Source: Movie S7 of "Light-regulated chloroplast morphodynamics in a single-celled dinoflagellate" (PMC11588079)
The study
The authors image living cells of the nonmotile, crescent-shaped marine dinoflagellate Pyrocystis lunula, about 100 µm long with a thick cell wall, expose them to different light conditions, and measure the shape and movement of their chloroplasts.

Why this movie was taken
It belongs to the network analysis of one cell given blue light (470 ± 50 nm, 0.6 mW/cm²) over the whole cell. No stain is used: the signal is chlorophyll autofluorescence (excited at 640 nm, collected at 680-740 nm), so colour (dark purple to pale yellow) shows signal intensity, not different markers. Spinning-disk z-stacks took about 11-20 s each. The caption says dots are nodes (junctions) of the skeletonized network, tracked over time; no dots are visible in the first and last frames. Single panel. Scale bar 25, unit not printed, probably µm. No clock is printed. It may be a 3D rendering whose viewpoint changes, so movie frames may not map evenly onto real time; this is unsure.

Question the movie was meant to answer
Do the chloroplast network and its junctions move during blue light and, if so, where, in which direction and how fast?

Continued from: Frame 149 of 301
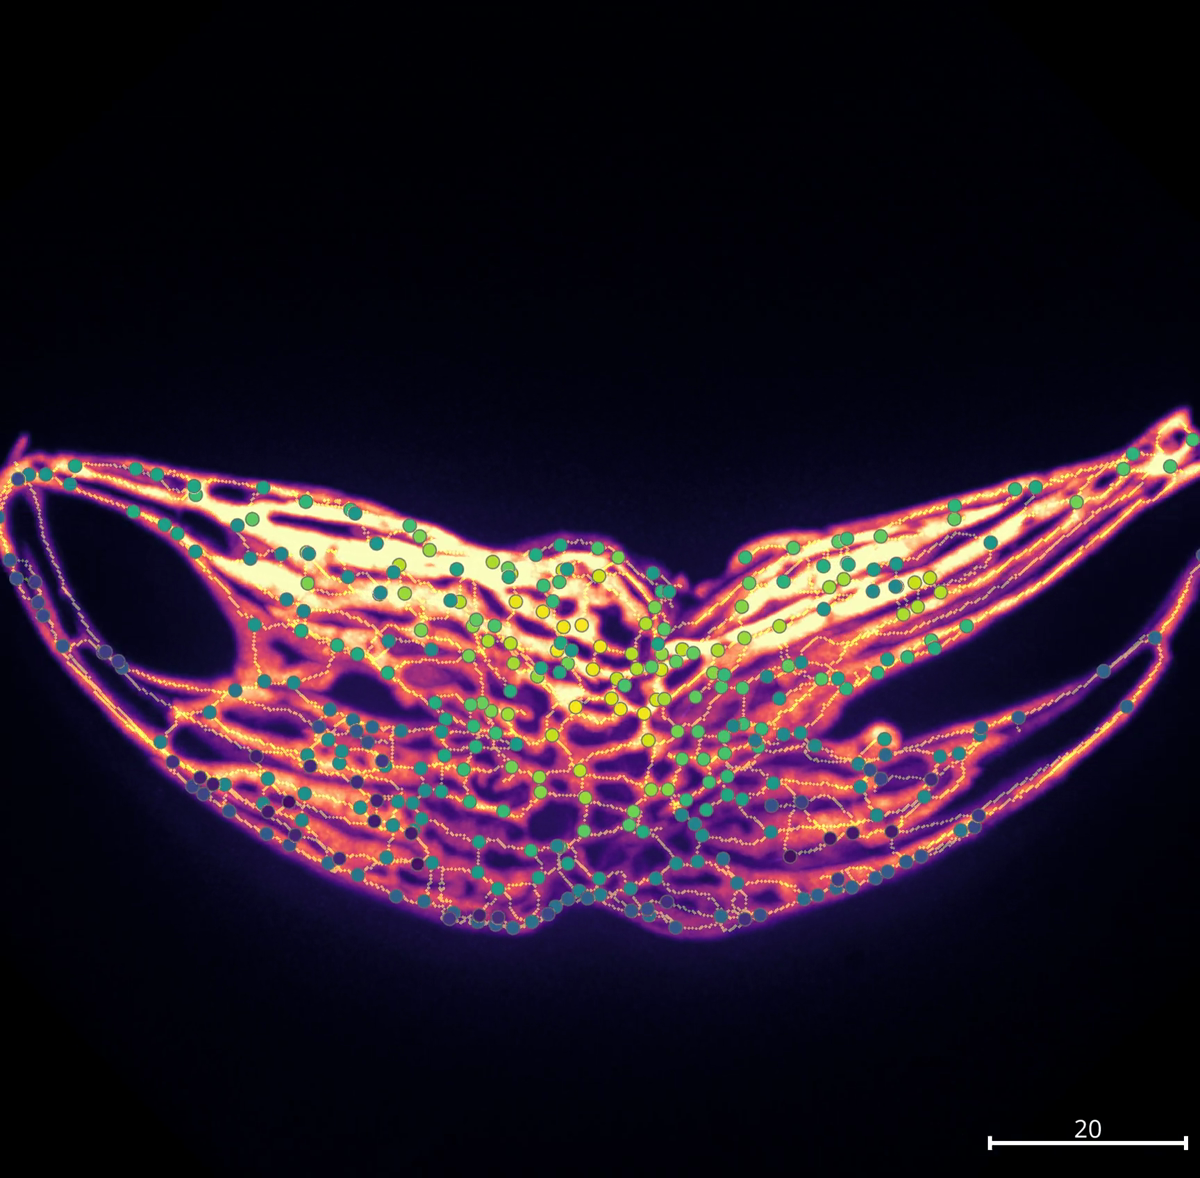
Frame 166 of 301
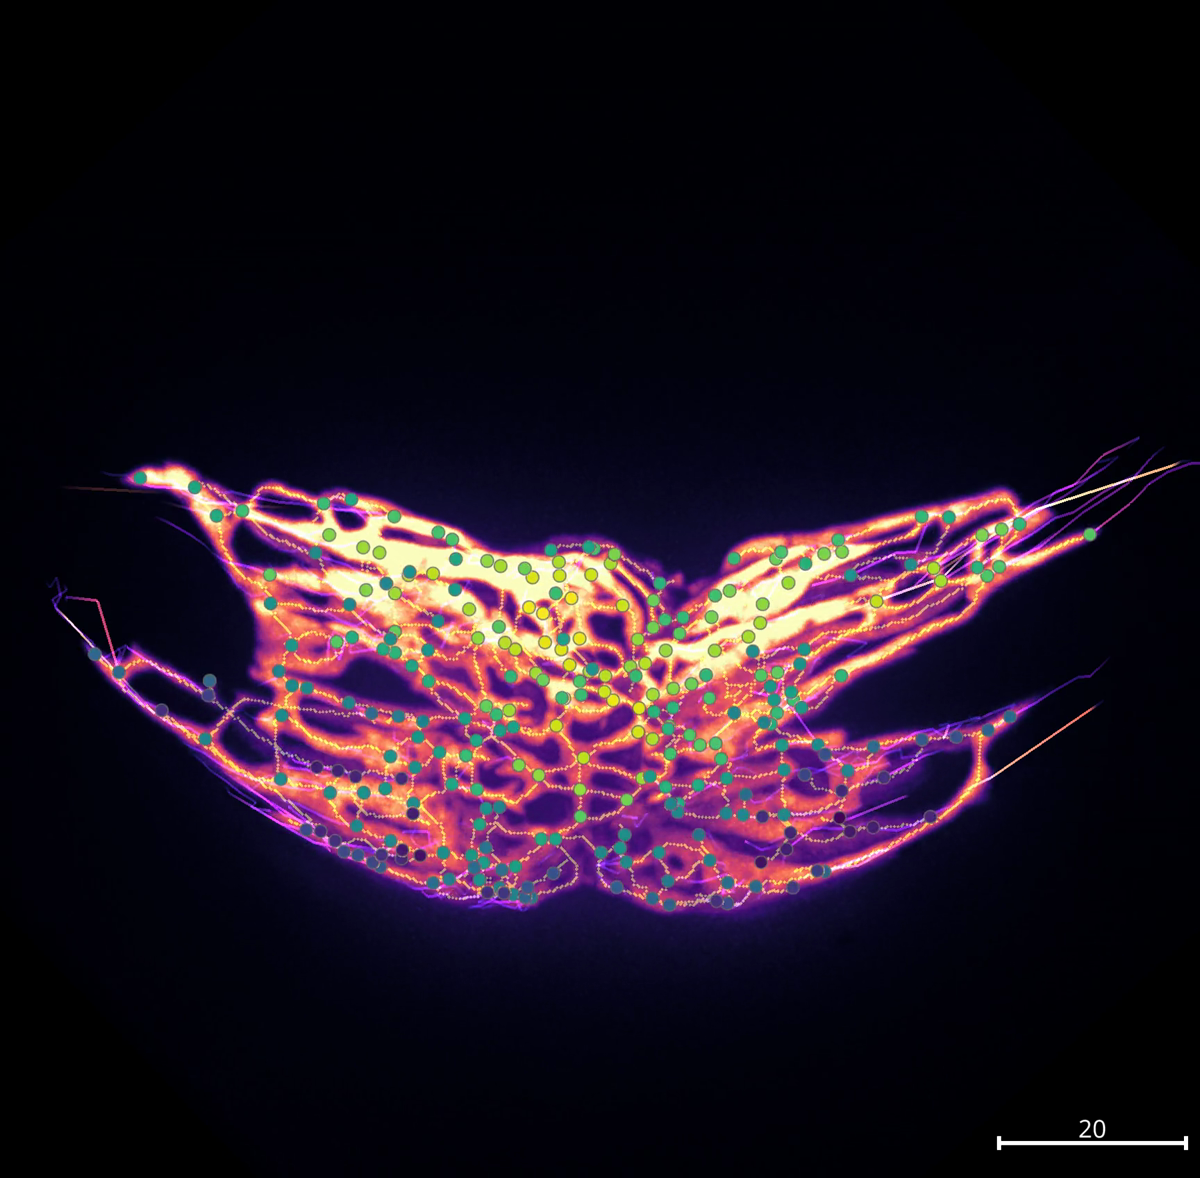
The chloroplast network is now retracting from both horns, the first clear movement of its own. Horn to horn, the plastid shrinks from at least 121 to about 102 scale units while its depth stays near 40. Both arms move inward, which a turning view cannot explain. By the clock of a companion recording of this same cell, this frame falls near 1.6 min, and one scale unit is close to 1 µm. Withdrawal is slight for the first 0.7 min, then the two arms together shorten the plastid at roughly 0.4-0.6 µm/s.

Junction tracks trail outward along the arms, while the ring and central mesh stay nearly in place, so the shortening runs along the cell. The closed loop in one horn parts and its two sides withdraw separately, contrary to my guess that they would retreat together. One tip thickens as its strand shortens, and the rounded lobe merges into the arm.

Motors or cytoskeletal contraction probably pull plastid inward to limit blue-light absorption, though neither is labelled. The longest straight track segments are probably linking errors, since they would need well over 1 µm/s while plastid tips move at up to about 0.4. Fast-moving arm junctions keep intermediate values, favouring depth over speed.

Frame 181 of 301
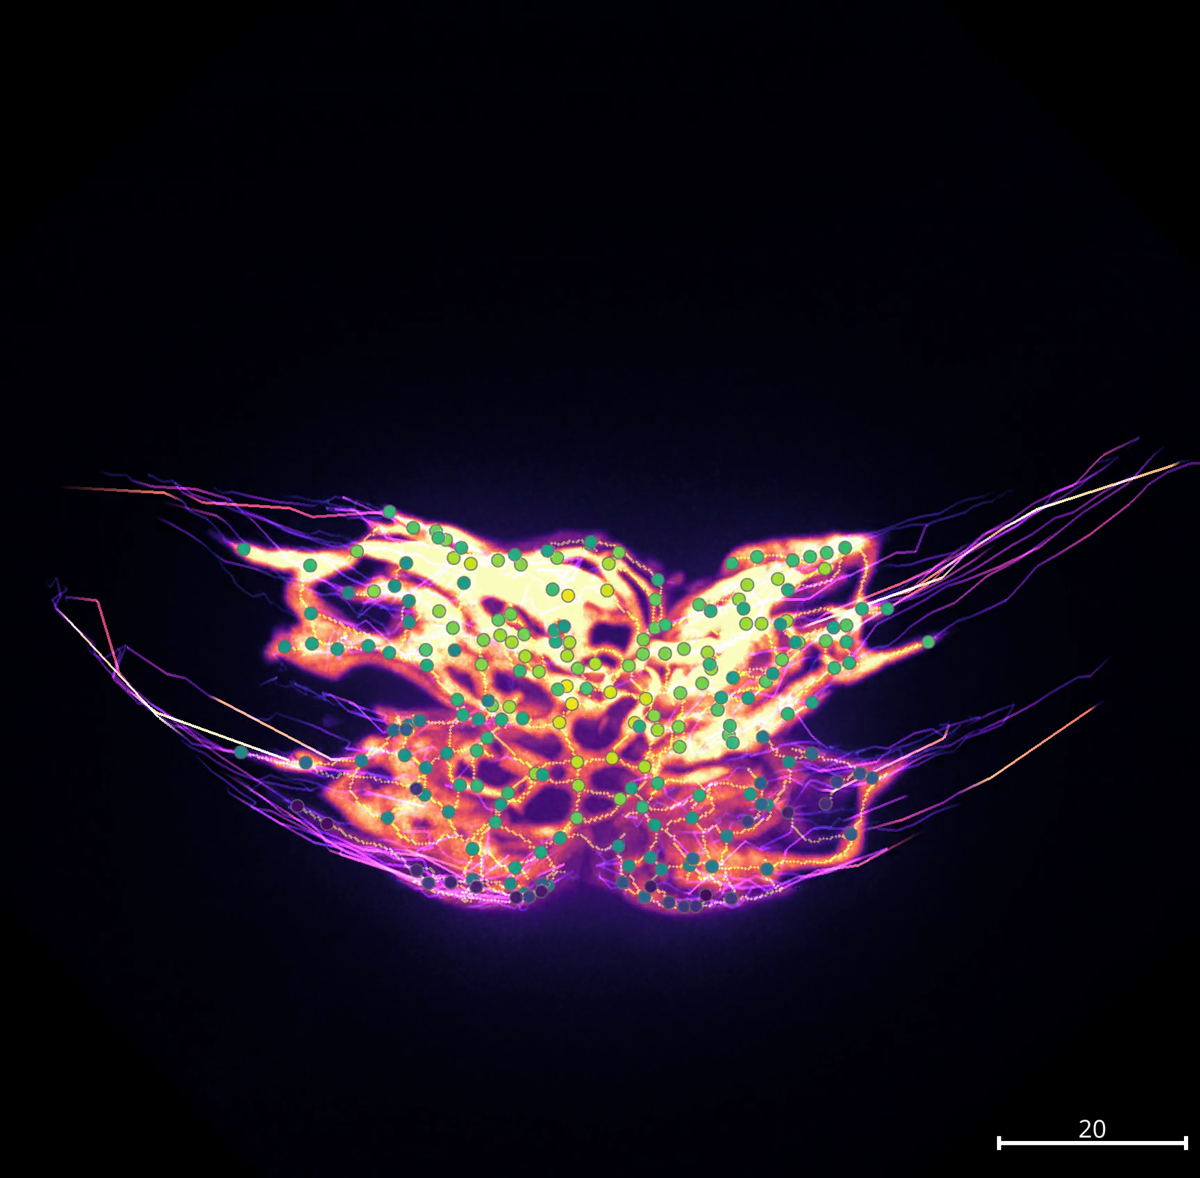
The plastid keeps withdrawing from both horns, shortening from about 102 to 73 scale units, but the pace eases by about half. By the clock of the same-cell recording, both arms together give up 0.4-0.5 µm/s at first and then about 0.24 µm/s on average until this frame, near 3.2 min. Arm tips move roughly 11-17 units inward, while the central notch and depth across the cell barely change, so retraction remains lengthwise. Junction tracks curve along the convex margin, as expected if cytoskeletal tracks or cortical cytoplasm guide the pull. Longer track segments look brighter, so track shading probably encodes speed.

Compaction happens mostly within the arms: slits narrow, a loop on the convex side collapses into one tapering strand, and junctions thin out as strands merge or become unresolvable. Central polygons stay open and rounded. Stronger chlorophyll signal probably reflects packed, self-shading plastid. My idea that the mesh could fold without breaking is only partly right: one arm loses an outer cross-link, leaving an open cleft between two separately retracting lobes.

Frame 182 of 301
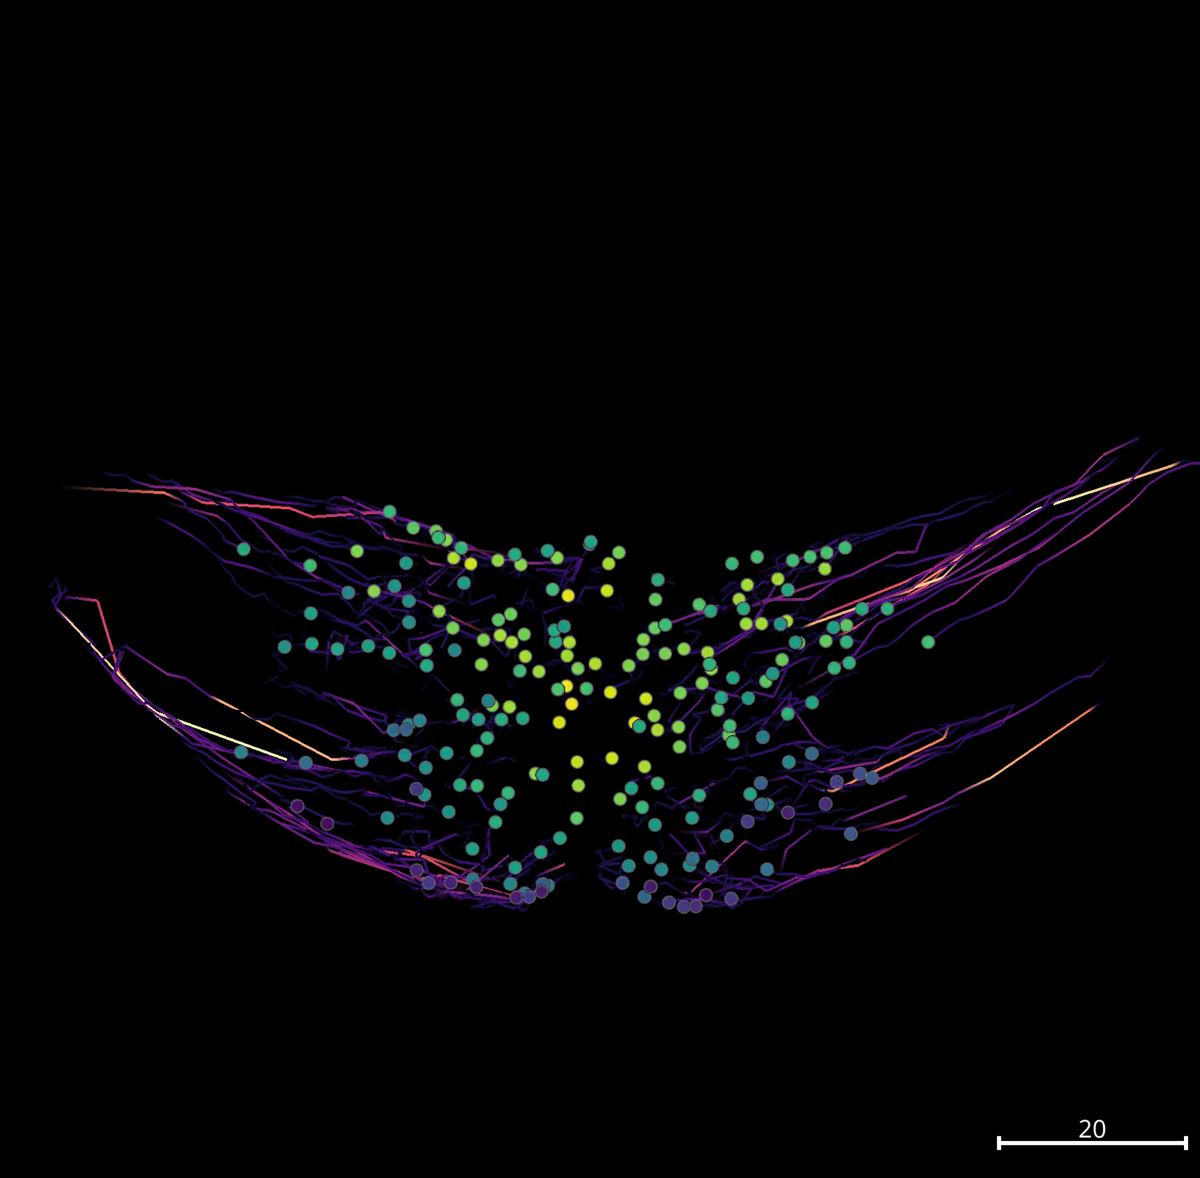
The plastid has not moved further. The junctions and their tracks are the same as one frame ago, and the simultaneous loss of all chlorophyll signal and skeleton means these layers were switched off in the rendering, not that pigment bleached or plastid vanished.

The tracks alone summarize the retraction so far. Junctions from both horns travelled inward along the cell, some over roughly 30-40 scale units, while those at the midline left almost no trace. In a fixed-view recording of this same cell, plastid within about 10 µm of the midline moves at 0.02 µm/s or less, and inward speed rises outward to 0.1-0.2 µm/s in the outer arms. The arms are therefore shortening along much of their length, rather than being drawn in as rigid units, while the middle hardly shortens at all. Contractile elements spread through the arms would fit, with the nucleus and dense central cytoplasm as a possible anchor, though none is labelled.

Longer segments are again the brightest and lie mostly in the outer arms, supporting track shading as speed. The longest are faster than any plastid tip, so they are probably jumps between different junctions. Short zigzags farther in probably mix local remodelling with skeletonization noise.

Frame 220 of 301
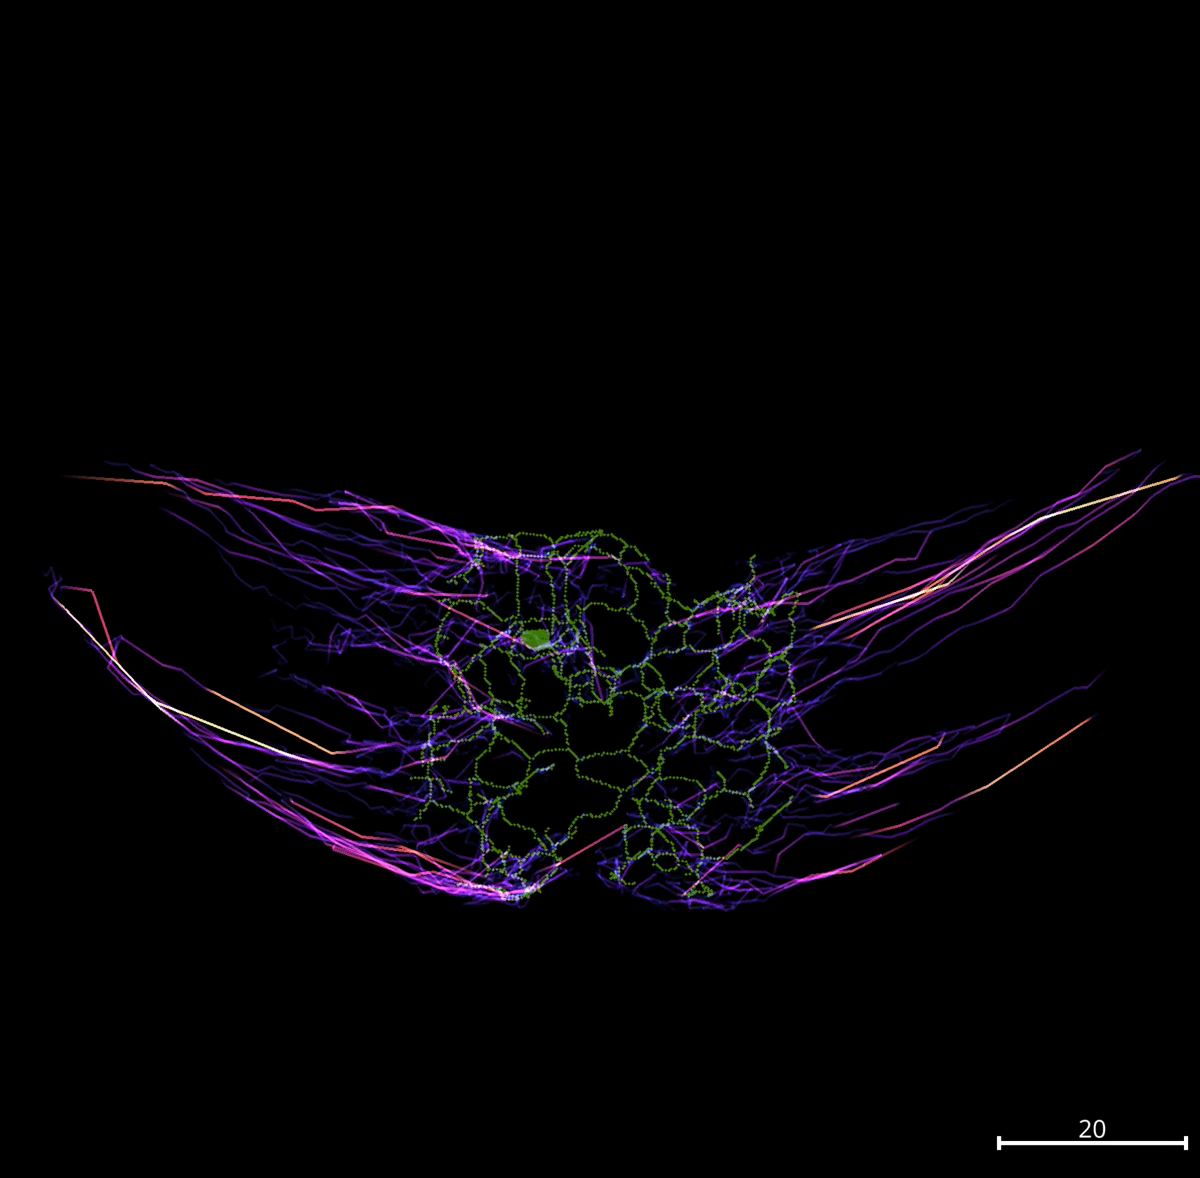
The plastid goes on withdrawing from both arms, but the pull is now running down. Its junction network shortens from about 73 to roughly 40 scale units, quickly at first and then by only 2-3 units per step near the end, while its depth stays around 40. By the same-cell recording, this takes until about 7 min, and combined shortening falls from roughly 0.3 µm/s to below 0.1. It has become a compact central mass, about as long as it is deep. The last small changes are less certain, because the view starts tilting again.

The returning skeleton shows large polygons still open at the midline and small, crowded ones toward the retracted edges. Uniform contraction should shrink both, so this supports arms that shorten along their length toward a middle that hardly contracts. Slowing probably means packed strands resist further compression, or that motor-driven transport is ending; this movie cannot separate these. The compact mass should shade itself, limiting blue-light absorption.

Junction tracks still converge inward from both sides. One long segment crossing the nearly stationary convex notch is probably a linking error, and the small filled patch a skeletonizing artefact.

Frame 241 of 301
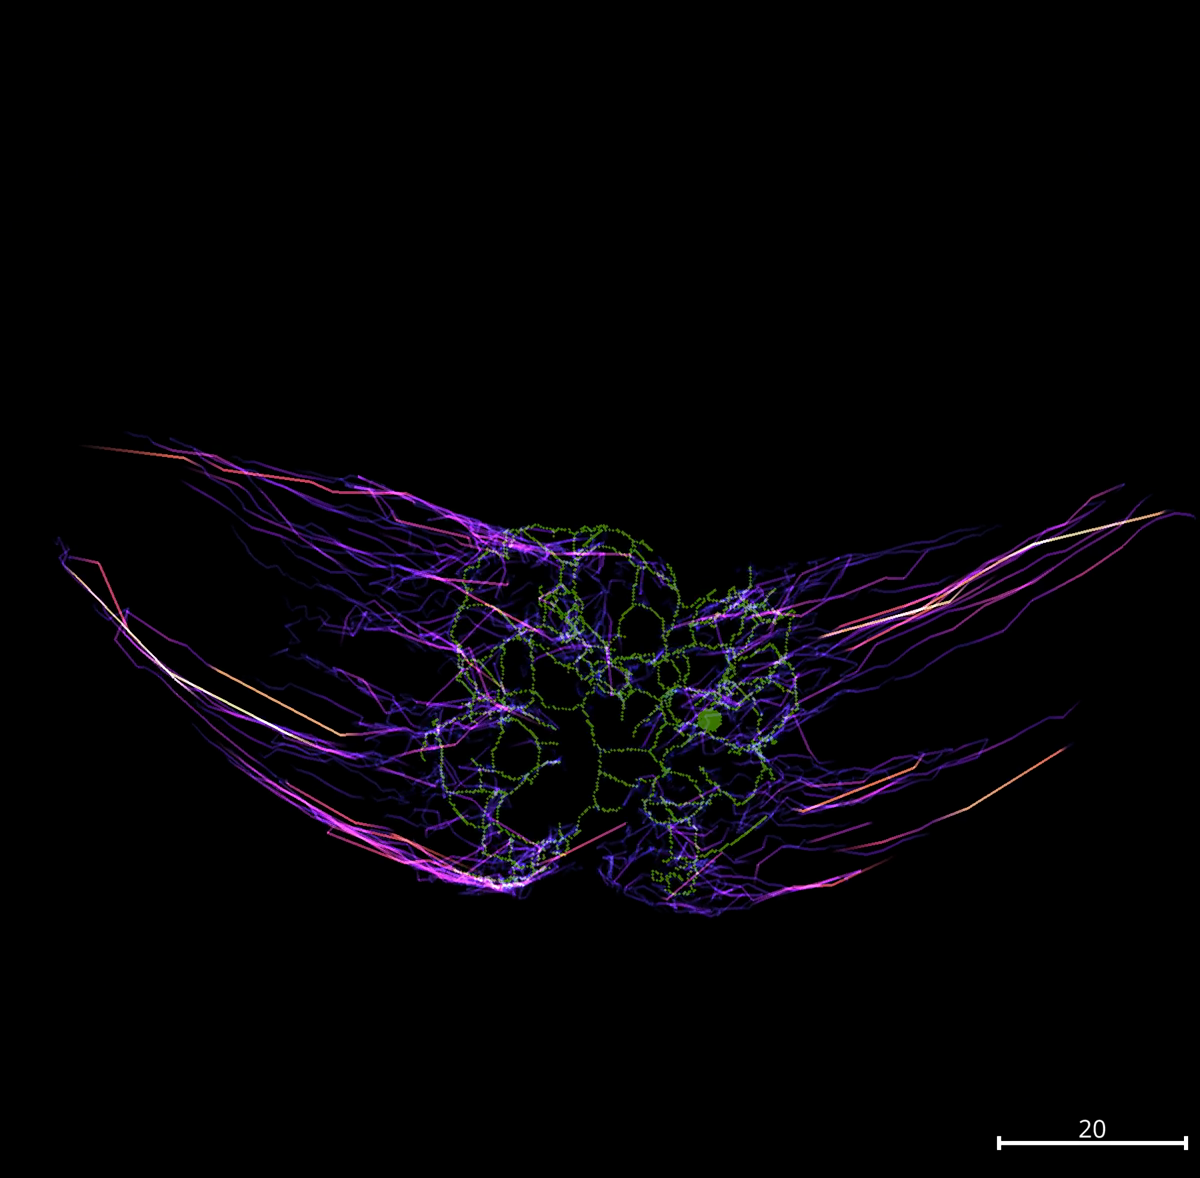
The plastid has almost stopped withdrawing and now sits as a compact mass at the cell centre. Its skeleton measures 39-40 scale units along the cell, hardly less than before, with depth still near 39. The turning view hides so small a change, but a fixed-view recording of this same cell shows a slow creep of about 2 µm over this period, roughly 7.0-8.3 min. No junction lays down a new long inward track, so the fast withdrawal is over.

The skeleton still changes inside this nearly steady outline. Near the concave edge a polygon widens and rounds, and in one half of the mass a ring persists while a link toward the midline is lost and polygons merge into a larger gap, bordered by one long strand running across the cell. In the fixed view, gaps fall from about 32 to 26 while their share of the mass rises slightly, so plastid really is being rearranged. The single lost link is less certain, since strands crossing at different depths could mimic it. The filled patch jumps between halves and vanishes at times, confirming it as a skeletonizing artefact.

Gaps that stay open or even widen make simple close-packing a poor explanation for the slowdown; inward and resisting forces may have balanced, or transport may have ended.

